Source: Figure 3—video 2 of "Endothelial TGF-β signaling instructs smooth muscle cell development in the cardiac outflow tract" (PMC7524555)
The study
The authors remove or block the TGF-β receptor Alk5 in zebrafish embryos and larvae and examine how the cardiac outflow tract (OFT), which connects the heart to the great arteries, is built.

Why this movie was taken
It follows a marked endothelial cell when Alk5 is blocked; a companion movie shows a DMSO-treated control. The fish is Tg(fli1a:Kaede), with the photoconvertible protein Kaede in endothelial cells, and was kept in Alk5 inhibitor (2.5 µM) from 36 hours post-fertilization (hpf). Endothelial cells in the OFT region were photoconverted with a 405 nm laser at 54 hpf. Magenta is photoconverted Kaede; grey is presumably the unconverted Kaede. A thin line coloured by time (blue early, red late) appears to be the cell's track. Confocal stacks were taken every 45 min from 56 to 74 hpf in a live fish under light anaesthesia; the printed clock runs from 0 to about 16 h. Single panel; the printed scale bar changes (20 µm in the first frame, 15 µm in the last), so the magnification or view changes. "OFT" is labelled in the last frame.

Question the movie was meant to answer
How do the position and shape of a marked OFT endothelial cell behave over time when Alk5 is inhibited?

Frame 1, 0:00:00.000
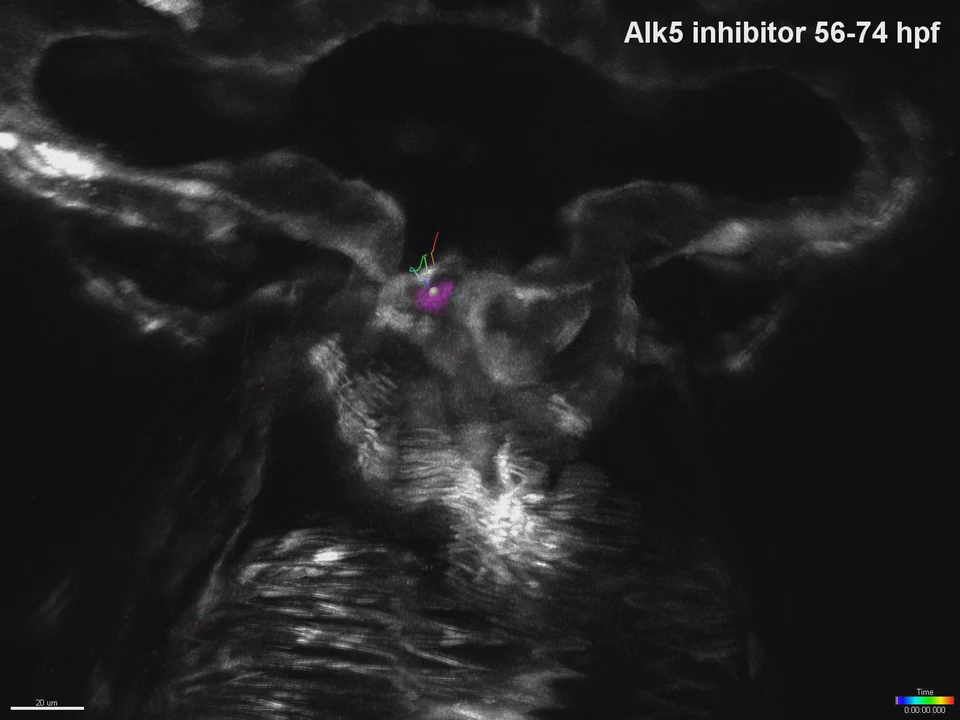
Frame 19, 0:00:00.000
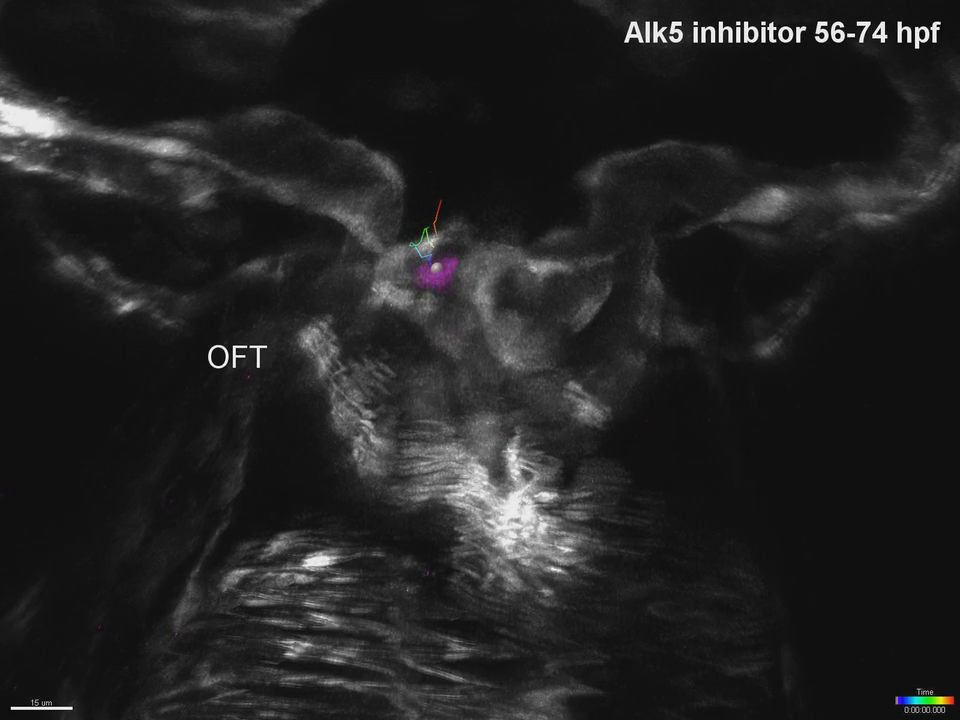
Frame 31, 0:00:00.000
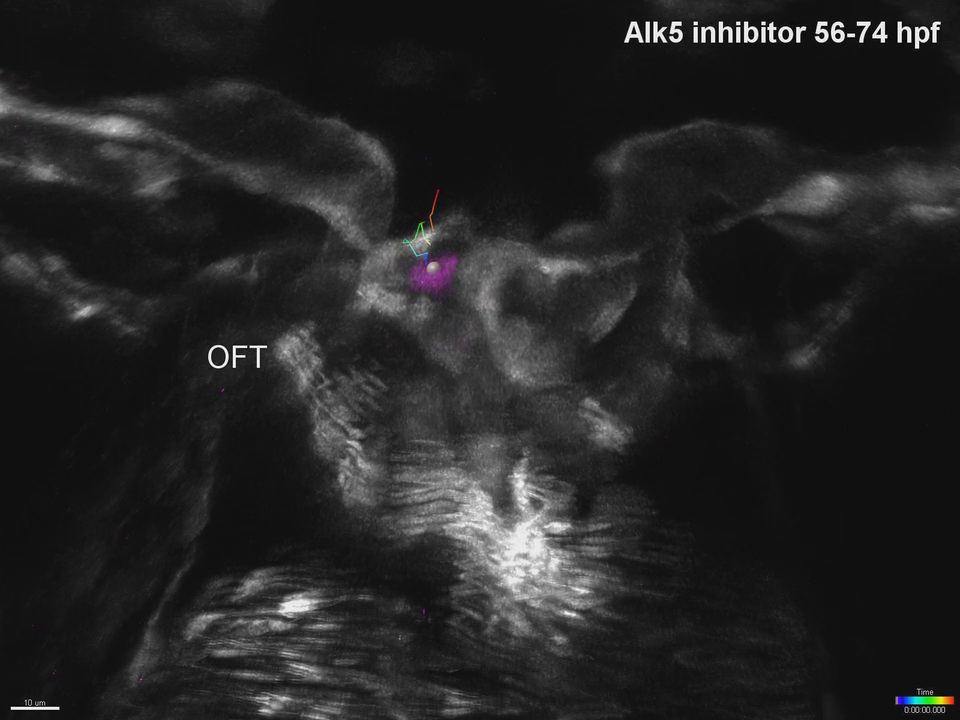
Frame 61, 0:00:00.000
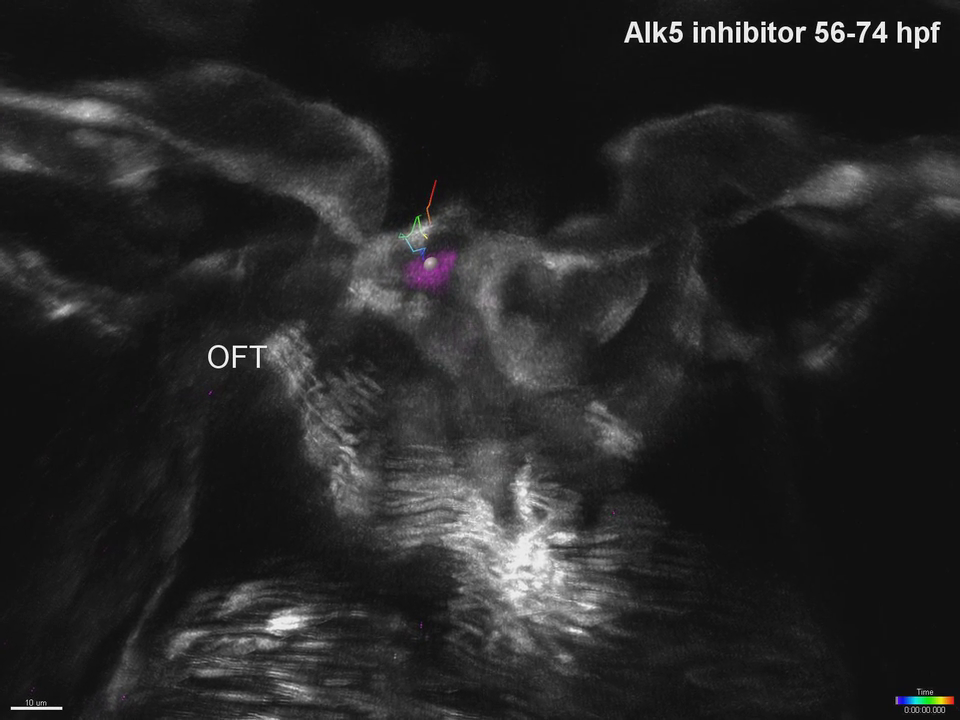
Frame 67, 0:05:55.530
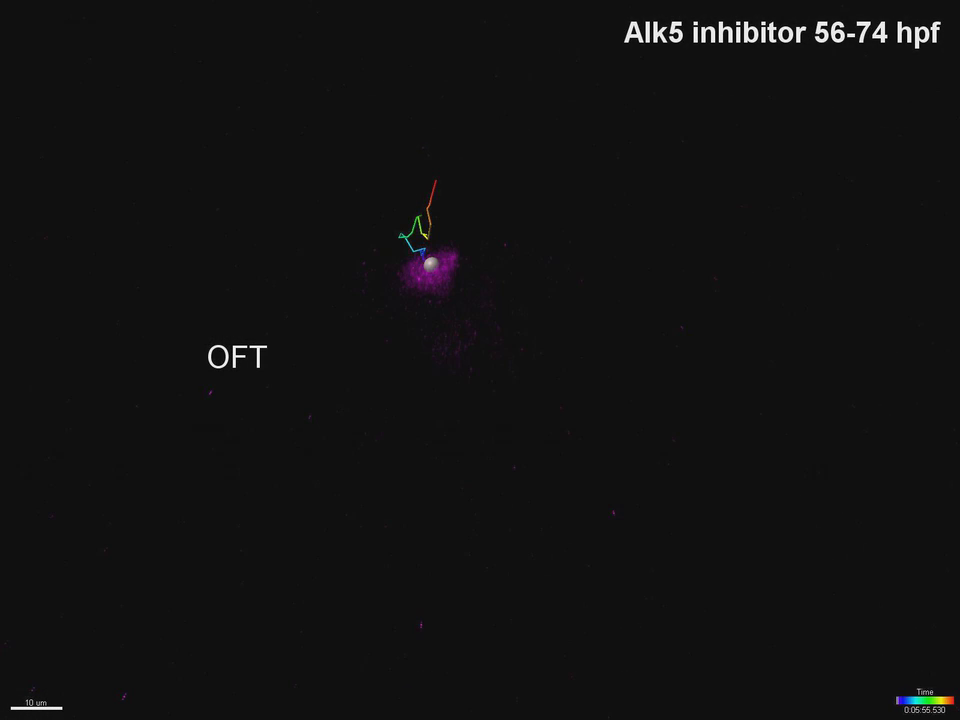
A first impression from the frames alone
The cell and the proximal wall shift distally together, so much of the cell's displacement may be tissue transport. The cell's projected displacement is about 12–14 µm, yet the notes put its distance from the bright proximal wall at about 59 µm at the start and 62 µm at the end. The track alone looks like migration, but the tissue frame suggests the cell nearly kept its place. This would mean that cell tracks not referenced to the wall overstate migration in inhibited hearts. Tilt and a change in the landmark are alternatives, and the neighbouring endothelium is hidden between the two ends.

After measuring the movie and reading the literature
Blocked heart-outlet cell and outlet base shift together
In one Alk5-inhibited fish, a marked cell lining the heart's outlet shifts about 13 micrometres across the image in 16 hours and the base of the outlet shifts about 6-10 the same way, so the cell gains only a few micrometres on it, but two end views cannot show whether tissue growth, drift or tilt is the cause.

In zebrafish, endothelial cells at the distal end of the outflow tract normally move forward into the ventral aorta between about 54 and 74 hpf. This movie follows one such cell with Alk5 blocked. The first reader saw the cell and the bright proximal wall both shift distally and asked whether the track is tissue transport.

What cannot be tested comes first. Grey is visible only at the two ends, so neighbours cannot be followed and the stacks cannot be registered in 3D. There is one cell in one fish. The only reference between the ends, faint red signal deeper in the outflow tract, stays about still from frame 250 to 530 while the cell moves about 7-8 µm. It is dim and patchy, but it speaks weakly against pure transport.

The end-to-end shift is real in the projection. At one scale and one camera view the cell moves 13.5 µm, nearly all distal. Three of three wall measures move the same way: brightest patch 6-10 µm, texture 5.7-8.6 µm and the outflow-ventricle gap about 6-11 µm. A synthetic shift is recovered exactly. Cell-to-wall distance goes from 58-60 to 62-64 µm. Roughly 40-80% of the cell's projected shift is thus shared with the wall. The ventricle and arches, weaker rulers, move by quite different amounts, so the tissue is not one rigid block.

The single control differs. Its cell moves 33 µm distally while its wall texture registers 1.4-6.7 µm the other way, with a fixed camera. Its ventricle would give a smaller gain, about 25 µm.

The cause is untested. The closing rotation displaces the track's end, its early part and the wall differently, so there is hidden depth motion. Drift, settling, tilt and growth cannot be separated, and the marked object ends two-lobed with a tail.

The source paper already says inhibited cells 'did not appear to move from their original position' in this movie, and its plotted displacement is measured from the bulbo-ventricular valve, so the worry about unreferenced tracks does not reach that plot. A separate caution: its inhibitor mean of about 72 µm far exceeds the few µm gained here; the 'farthest cell' rule may explain this, by inference from eye measurements.

Verdict: the shared shift is seen in one fish; transport is one of several causes; the main conclusion is already in the paper. Interest is low.

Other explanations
1) Drift or settling of fish or heart. For: no drift correction is mentioned in the Methods passages read. Against: wall, ventricle and arches shift by -7.6, -2.9 and -23.5 µm, so rigid in-plane drift alone fails, though the last two are weak registrations. About 0.25.
2) Tilt or depth change between end stacks. For: the arches look very different, marked-cell brightness changes several-fold, parallax shows a depth component in the track. Against: wall texture still correlates at r about 0.8. About 0.3, probably mixed with 1.
3) Active migration over neighbours as the main cause. For: 2-8 µm residual, possibly more in 3D; the faint red signal stays put while the cell moves about 7-8 µm; a tail-like process from about frame 300. Against: the end-to-end wall shift. Not excluded; about 0.25.
4) Landmark swap. Against: texture correlation and the dark gap agree with the blob. About 0.15.
5) Division or shape change. The end object is two-lobed; this could add several µm to the centroid. Division itself was not tested.
The likelihoods overlap because rivals can act together.

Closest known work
PMC7524555 (opened; source) is nearest: same conclusion that inhibited distal cells stay put, with a valve-referenced displacement in 7 inhibited and 9 control larvae. Left as new: only the estimate, for one fish, of how much of this movie's track is shared with the wall.
PMC13195751 (opened): cites the source for 'anterior displacement' of endothelial cells into the ventral aorta by an unknown mechanism; no cell tracking against tissue in the passages read.
PMC8990920 (opened): Ltbp1/3 loss dilates the outflow tract; compares itself with alk5 mutants; nothing on cell displacement in the passages read.
PMC5962599 (listing only): live imaging of progenitor addition to the heart; different cells and question.

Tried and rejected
Ventricle (r 0.39) and arches (r 0.64; about -23 µm in both fish) as rulers: weak, and the visible vessels change between end stacks. With the control's ventricle as reference (-8.2 µm, r 0.54) its cell gain would fall to about 25 µm. Control brightest blobs: 3 of 4 thresholds jump to another structure, so only texture registration is used; the control's dark gap is mostly unreadable. Threshold-based distal OFT edge failed at the end frames. Closing camera move as a known pan failed because it is a rotation; a synthetic shift was used instead. Opening zoom gave no usable parallax. Faint red signal as an intermediate reference: dim, patchy, window-clipped; weakly against transport. Control camera checked: track overlay stays within a few px from frame 74 to 541.

